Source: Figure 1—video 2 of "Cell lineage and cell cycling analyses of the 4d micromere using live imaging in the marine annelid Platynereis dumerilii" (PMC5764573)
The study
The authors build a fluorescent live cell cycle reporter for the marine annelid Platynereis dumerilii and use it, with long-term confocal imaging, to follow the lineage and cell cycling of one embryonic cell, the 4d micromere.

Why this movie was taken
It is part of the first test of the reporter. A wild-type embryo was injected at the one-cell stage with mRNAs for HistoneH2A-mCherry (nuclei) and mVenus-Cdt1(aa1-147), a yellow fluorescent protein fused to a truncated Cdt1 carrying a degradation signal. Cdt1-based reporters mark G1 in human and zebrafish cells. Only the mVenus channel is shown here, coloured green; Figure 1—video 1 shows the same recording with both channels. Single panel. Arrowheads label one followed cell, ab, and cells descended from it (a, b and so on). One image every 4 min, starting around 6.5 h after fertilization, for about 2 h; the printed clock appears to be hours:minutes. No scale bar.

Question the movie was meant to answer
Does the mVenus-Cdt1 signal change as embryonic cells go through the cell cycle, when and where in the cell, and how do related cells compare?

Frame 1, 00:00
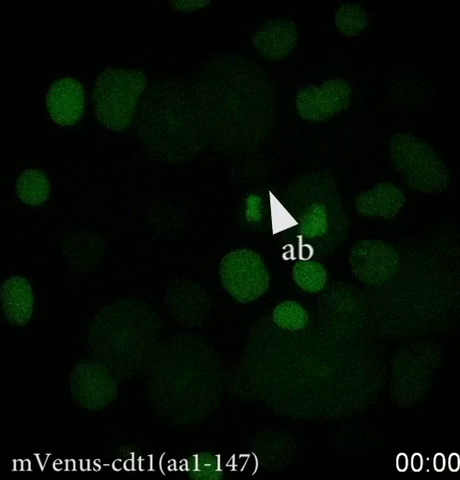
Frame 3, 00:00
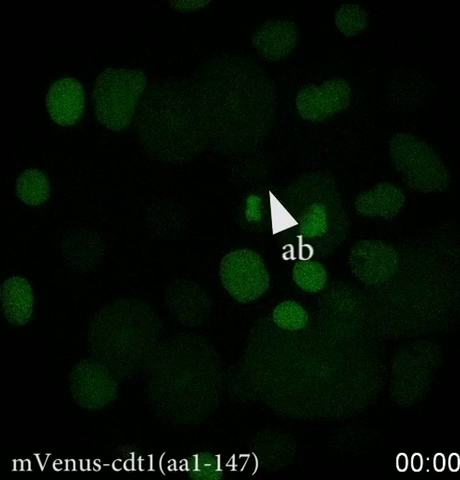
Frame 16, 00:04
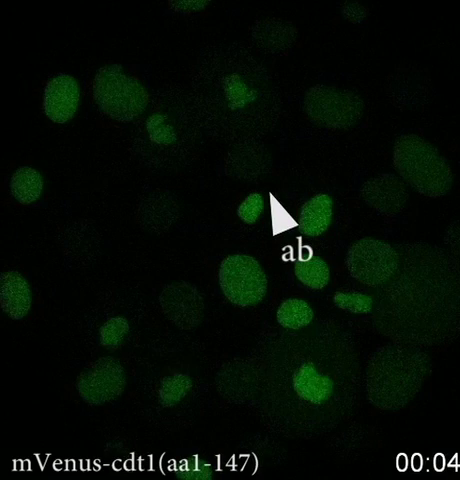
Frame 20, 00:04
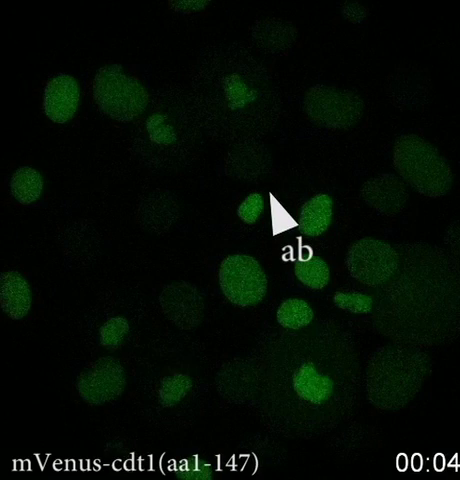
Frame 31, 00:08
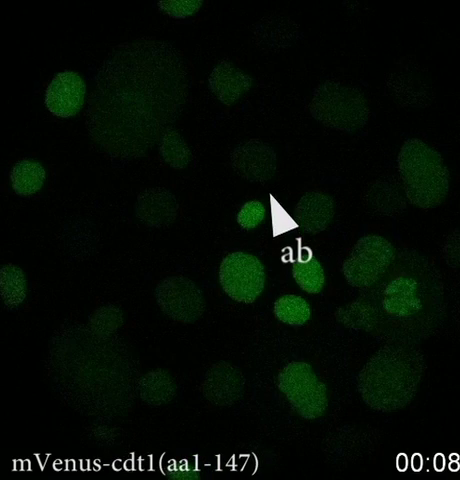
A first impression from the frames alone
MVenus-Cdt1 rebuilds late in interphase and is high just before mitosis, so it does not mark G1 alone. Frames: ab's nucleus starts almost invisible, brightens steadily without dividing to 00:32, and disperses its reporter through the cell by 00:36. Other large nuclei also brighten shortly before becoming diffuse. Established: human and zebrafish Cdt1 reporters used in FUCCI mark G1, while Cdt1 fragments destroyed only during S phase can return in G2. Inference: here the reporter behaves as an 'absent in S phase' marker, present in late S/G2, mitosis and any G1. A lit nucleus could be misread as G1.

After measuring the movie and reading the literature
Cdt1 reporter refills before mitosis, as authors say
In this worm embryo the green cell-cycle marker fades soon after division and then climbs back until the next mitosis, so a green nucleus need not be in G1; the paper itself already says this.

What cannot be tested here comes first. The movie has no live S-phase marker and no degron mutant, so cell-cycle phase and mechanism are inferred.

The first reader saw cell ab's nucleus brighten in mVenus-Cdt1 until it divided. That is correct. Using the companion histone channel to outline nuclei, ab rose from 6.7 to 36.9 units over 32 min while histone rose only from 64 to 84. By 36 min its chromosomes form a plate and the reporter fills the cell. Daughter b was bright after division (53), nearly dark (4), then rose again to 16.

The pattern is general in this recording. Choosing mitoses by histone alone gave 15 events; one was a false call. In 14 of 14 real mitoses mVenus rose until the nuclear envelope broke down. In two, the last frame before the plate fell because the reporter had already dispersed. In an independent embryo, Sample A, 7 of 7 clearly linked mitoses also rose over the last 10 min step; two further links were doubtful and set aside. Other nuclei dimmed while ab brightened, which argues against a change in laser or gain.

The best explanation is that the fragment, which has a PIP degron, is destroyed around S phase and then builds up again. The loss, refilling and dispersal are seen; that the refilling is G2, and that the degron causes it, are not tested. Some results limit the reader's wording. In the paper 51 of 58 EdU-positive nuclei still had mVenus, and 23 of 30 mVenus-negative nuclei lacked EdU, so 'absent in S phase' is too strong. Two nuclei refilled without dividing while followed, and long-lived bright nuclei brightened slowly, so a rise does not by itself announce mitosis.

The finding is already in the source paper. It names ab and b, says the reporter accumulates again before mitosis unlike the human one, and calls it 'not specific to the G1 phase'. Figure 1B and 1E show it, and Figure 7 with its supplements plots it in three samples. Similar behaviour is described for a C. elegans reporter, PIP-FUCCI and human Cdt1.

What remains is small: in the seven tracks that show the whole sequence, refilling starts 24-52 min before condensation, earlier than 'shortly before mitosis' suggests. This may mean the S bar for b is too short, but the EdU counts go against it.

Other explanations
1. Focus or z movement: histone rose 1.3-fold against 5.5-fold for mVenus in ab, and the rise repeats in 14/14 and 7/7 mitoses, the second from z-projections. No z-stack was available to me. Probability 0.01.
2. Gain, laser or slow global accumulation: other nuclei fell at the same time. Two long-lived bright, non-dividing nuclei did brighten slowly (median 1.07 and 1.08 per 12 min, tracks 20 and 25), and a third stayed flat (0.97, track 94); this is too slow to explain ab. Probability 0.01.
3. Rising nuclei are in G1: in seven whole tracks the reporter is present after division, lost, then rises with no second loss before mitosis. This needs the loss to mark S phase, which the movie cannot test directly. Probability 0.05.
4. The rise begins while S phase is still running: not excluded.

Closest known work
PMC5764573 (source, opened): same cell, same movie, same conclusion; nothing in the main claim is left as new. PMC9641140 (opened in passages): C. elegans CDT-1(1-189) reporter accumulates slowly from G2 and peaks in G1; same behaviour, other animal, later paper. PMC11564245 (opened in passages): PIP-FUCCI, Cdt1(1-17) lost at S onset and back from the start of G2, mammalian endothelium. PMC7473519 (opened in passages): native human Cdt1 re-accumulates in late S and G2. Left over: only the measured ramp timing, 24-52 min in 7 tracks.

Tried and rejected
Focus, gain, bleaching, saturation and repeated frames were considered as causes and rejected. My first selection of 11 nuclei required an mVenus fall at mitosis; replaced by a histone-only selection. Track 97 was rejected as a false mitosis. Two of nine Sample A links were rejected as doubtful although both rose.

